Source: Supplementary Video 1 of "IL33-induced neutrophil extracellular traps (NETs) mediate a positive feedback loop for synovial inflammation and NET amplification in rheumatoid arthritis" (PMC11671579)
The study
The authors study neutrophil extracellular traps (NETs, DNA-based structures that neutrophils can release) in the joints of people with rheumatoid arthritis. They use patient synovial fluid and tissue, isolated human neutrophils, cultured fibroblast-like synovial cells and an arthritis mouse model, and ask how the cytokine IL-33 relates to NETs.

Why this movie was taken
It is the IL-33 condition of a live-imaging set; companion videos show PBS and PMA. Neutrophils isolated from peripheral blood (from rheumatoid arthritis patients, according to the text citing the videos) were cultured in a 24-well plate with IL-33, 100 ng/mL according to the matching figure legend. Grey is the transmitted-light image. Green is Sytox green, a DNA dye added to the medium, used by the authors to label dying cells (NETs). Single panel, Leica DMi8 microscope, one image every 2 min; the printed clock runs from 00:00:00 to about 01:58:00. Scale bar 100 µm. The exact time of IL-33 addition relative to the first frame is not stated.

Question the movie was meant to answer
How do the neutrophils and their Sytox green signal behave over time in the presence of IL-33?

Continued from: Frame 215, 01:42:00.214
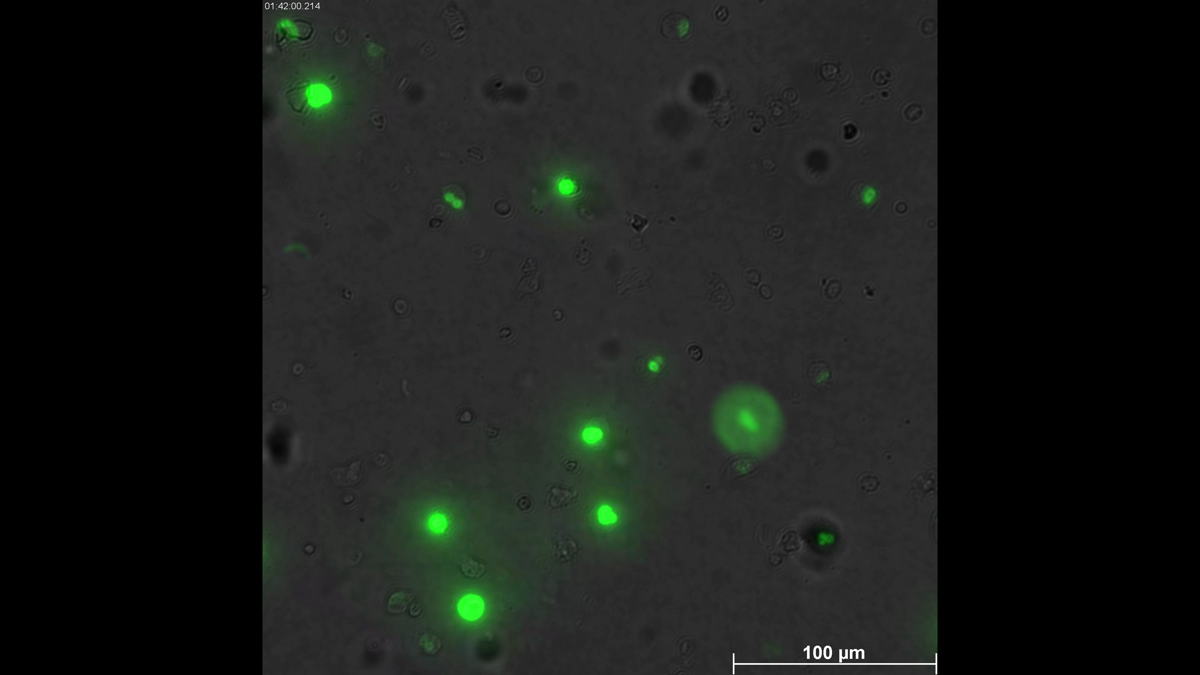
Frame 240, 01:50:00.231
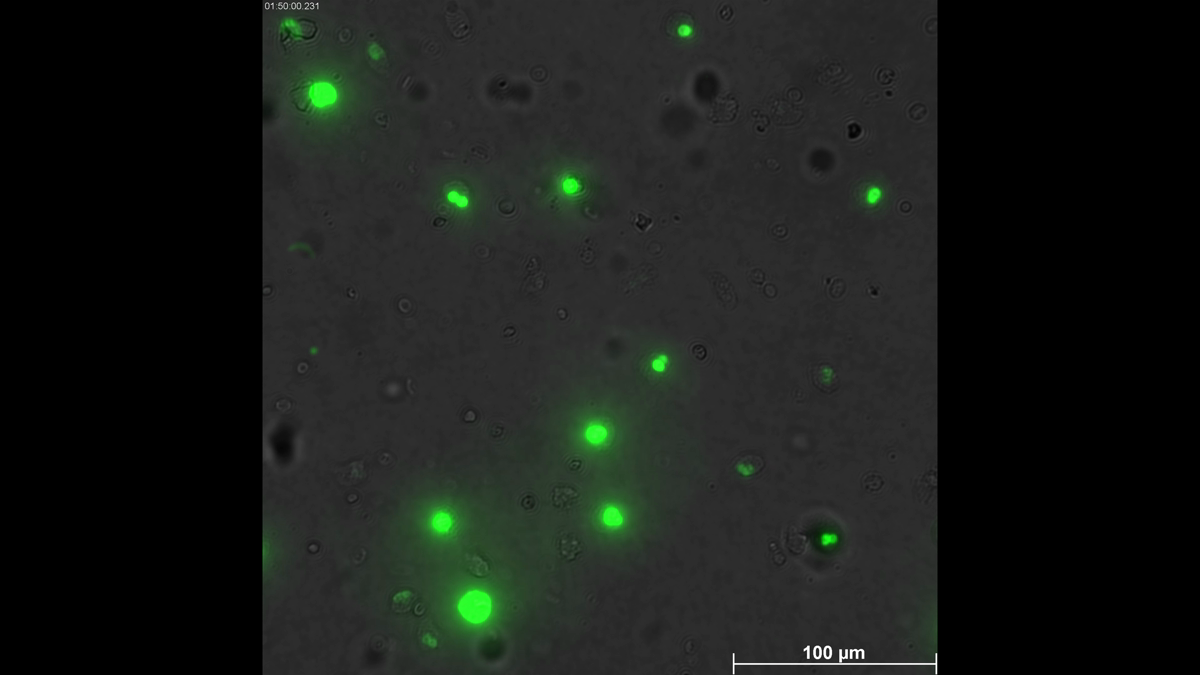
Chromatin in the oldest lower corpse now appears to swell abruptly. Its DNA mass holds at about 15 µm from 01:42 to 01:48, then reaches about 18 µm by 01:50, wider than the roughly 13 µm cell that first admitted dye. One explanation is that the nuclear envelope or another constraint gave way, letting decondensed chromatin push beyond the old cell boundary. The signal is saturated, so glare may exaggerate the growth, but neighbouring corpses do not jump at the same moment, so the exposure did not change. The mass stays round and smooth-edged and forms no web. In the PMA companion movie, however, some neutrophils expand within 2 minutes into smooth Sytox-positive discs up to nearly 30 µm wide, so this could be a smaller, late version of the same release. This cell was failing at the first frame, so its swelling says little about IL-33.

Elsewhere, cells that had begun leaking take up more dye. The two-lobed upper-left neutrophil and the right-hand cell brighten steadily, while the top-edge cell's pale patch becomes a compact bright spot of unchanged width. Two lower-left cells and one right of centre show clearer nuclear patches, supporting early leakage. The lower-central pair stay smooth and barely enlarge. Spread, granular upper-right neutrophils still exclude Sytox.

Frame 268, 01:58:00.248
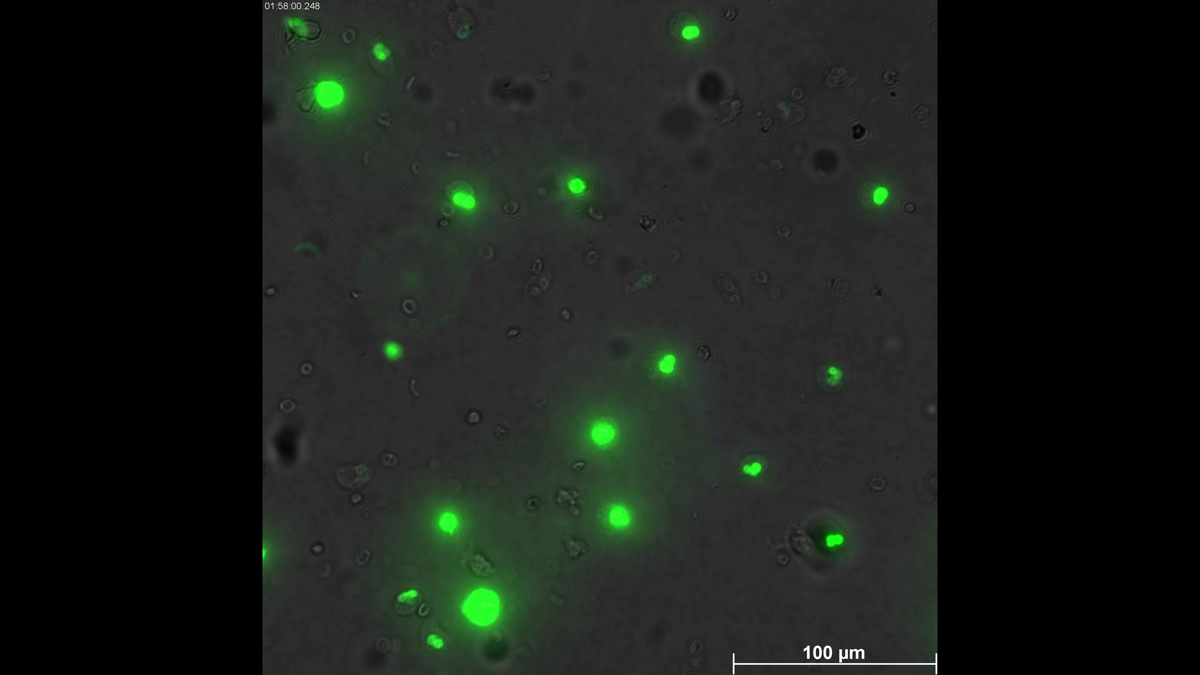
Membrane failure keeps recruiting neutrophils as the movie ends, and their nuclei mostly stay segmented as dye enters. In the two lower-left cells and two right of centre, pale patches sharpen over 8 minutes into bright lobes, again favouring gradual dye entry into packed, lobed DNA over early chromatin loosening. Faint signal now appears in a spread central neutrophil, an upper-right one that had excluded dye and a few others, probably the next to leak.

The oldest lower corpse's DNA widens from about 18 to 20 µm, nearly all of it by 01:52, and its outline becomes slightly angular. A burst that then stalls suits chromatin released from a constraint better than steady dye accumulation, though saturation limits confidence. The abruptly labelled corpse above and to its left gains a tiny pointed projection, perhaps a small DNA leak. Neither forms an extended web.

Beside them, granular neutrophils still reshape and exclude Sytox, so proximity to corpses does not guarantee death. Overall, patient neutrophils in IL-33 show delayed, asynchronous permeabilization: about 16 in this field are clearly positive at 01:58, against about three in the PBS companion at the same time. That difference fits an IL-33 effect, but it rests on one field per condition. Most labelled nuclei stay compact, unlike the broad DNA discs that fill the PMA companion.

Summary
Blood neutrophils stay alive by keeping their plasma membrane sealed, while actin and integrins let them spread and crawl. Sytox green reaches DNA only when that seal fails or DNA is released. Two neutrophils were already compromised at 00:00; the lower one labelled brightly within minutes. For about an hour their neighbours flattened, contracted and crawled, with no clear new deaths among cells followed in place. By 01:12–01:22 four more neutrophils had become permeable, and failure then spread asynchronously. By 01:58 about 16 cells were clearly positive, although some granular neighbours still excluded dye. The record skips 00:28–00:42, 00:58–01:12 and 01:28–01:42, so several onsets are known only to within 14 minutes. Several spread cells rounded up before or as they leaked. In many, dye first outlined packed nuclear lobes at a constant width of about 6–8 µm; some later broadened under a saturated signal. The oldest lower corpse's DNA jumped from about 15 to 18 µm between 01:48 and 01:50 and levelled off near 20 µm, consistent with late chromatin expansion. No neutrophil spread an extended DNA web.

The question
Largely answered for behaviour. With IL-33 present, patient neutrophils remain motile and mostly Sytox-negative through 00:58 (compare 00:00, 00:24 and 00:58), then progressively become positive (01:22, 01:42, 01:58). The PBS companion, with the same clock and gaps, ends with about three clear positives, so IL-33 plausibly promotes the late wave; one field per condition cannot prove it. In the PMA companion many compact nuclei label by 00:58, and by 01:28 most of the field is covered by smooth DNA discs roughly 20–30 µm wide. Against that reference, the IL-33 cells mostly resemble the compact, labelled stage, and only the oldest corpse approaches the disc. The frames therefore show delayed permeabilization, with possible early NET release in at most a few cells. Release after 01:58 remains possible.

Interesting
First, dye enters the lower-central pair while their nuclei are still lobed, earlier than in the PMA sequence known from other work, where chromatin fills the cell before the membrane ruptures (PMC6138659). This could mean lytic death, but early leakage does not exclude NETosis: ionomycin makes membranes porous before DNA leaks out (PMC5423591), and compact labelled nuclei precede some discs in the PMA companion. Confidence is moderate, because saturation hides what follows. Lower-exposure imaging with a permeant DNA dye, citrullinated histone and elastase staining, and PAD4 inhibition would test it.

Second, the two oldest corpses diverge: the lower one's DNA expands abruptly more than 100 minutes after permeabilization, while the upper one's slowly shrinks from about 11 to 9 µm. Differences in nuclear envelope integrity or protease and histone-modifying activity could explain this; dye fading could contribute to the shrinkage. Confidence is low with two cells; lamin labelling and protease inhibitors in many cells would help.

Third, failure comes after a lag of about an hour, and one cell visibly rounds up by 00:58, before it labels. A slow signalling programme could set the delay, and the quieter PBS field argues against shared culture stress alone. The lag is clear here, its cause is not. Replicate fields, timed IL-33 addition, ST2 blockade, reduced illumination and an actin reporter would separate these explanations.

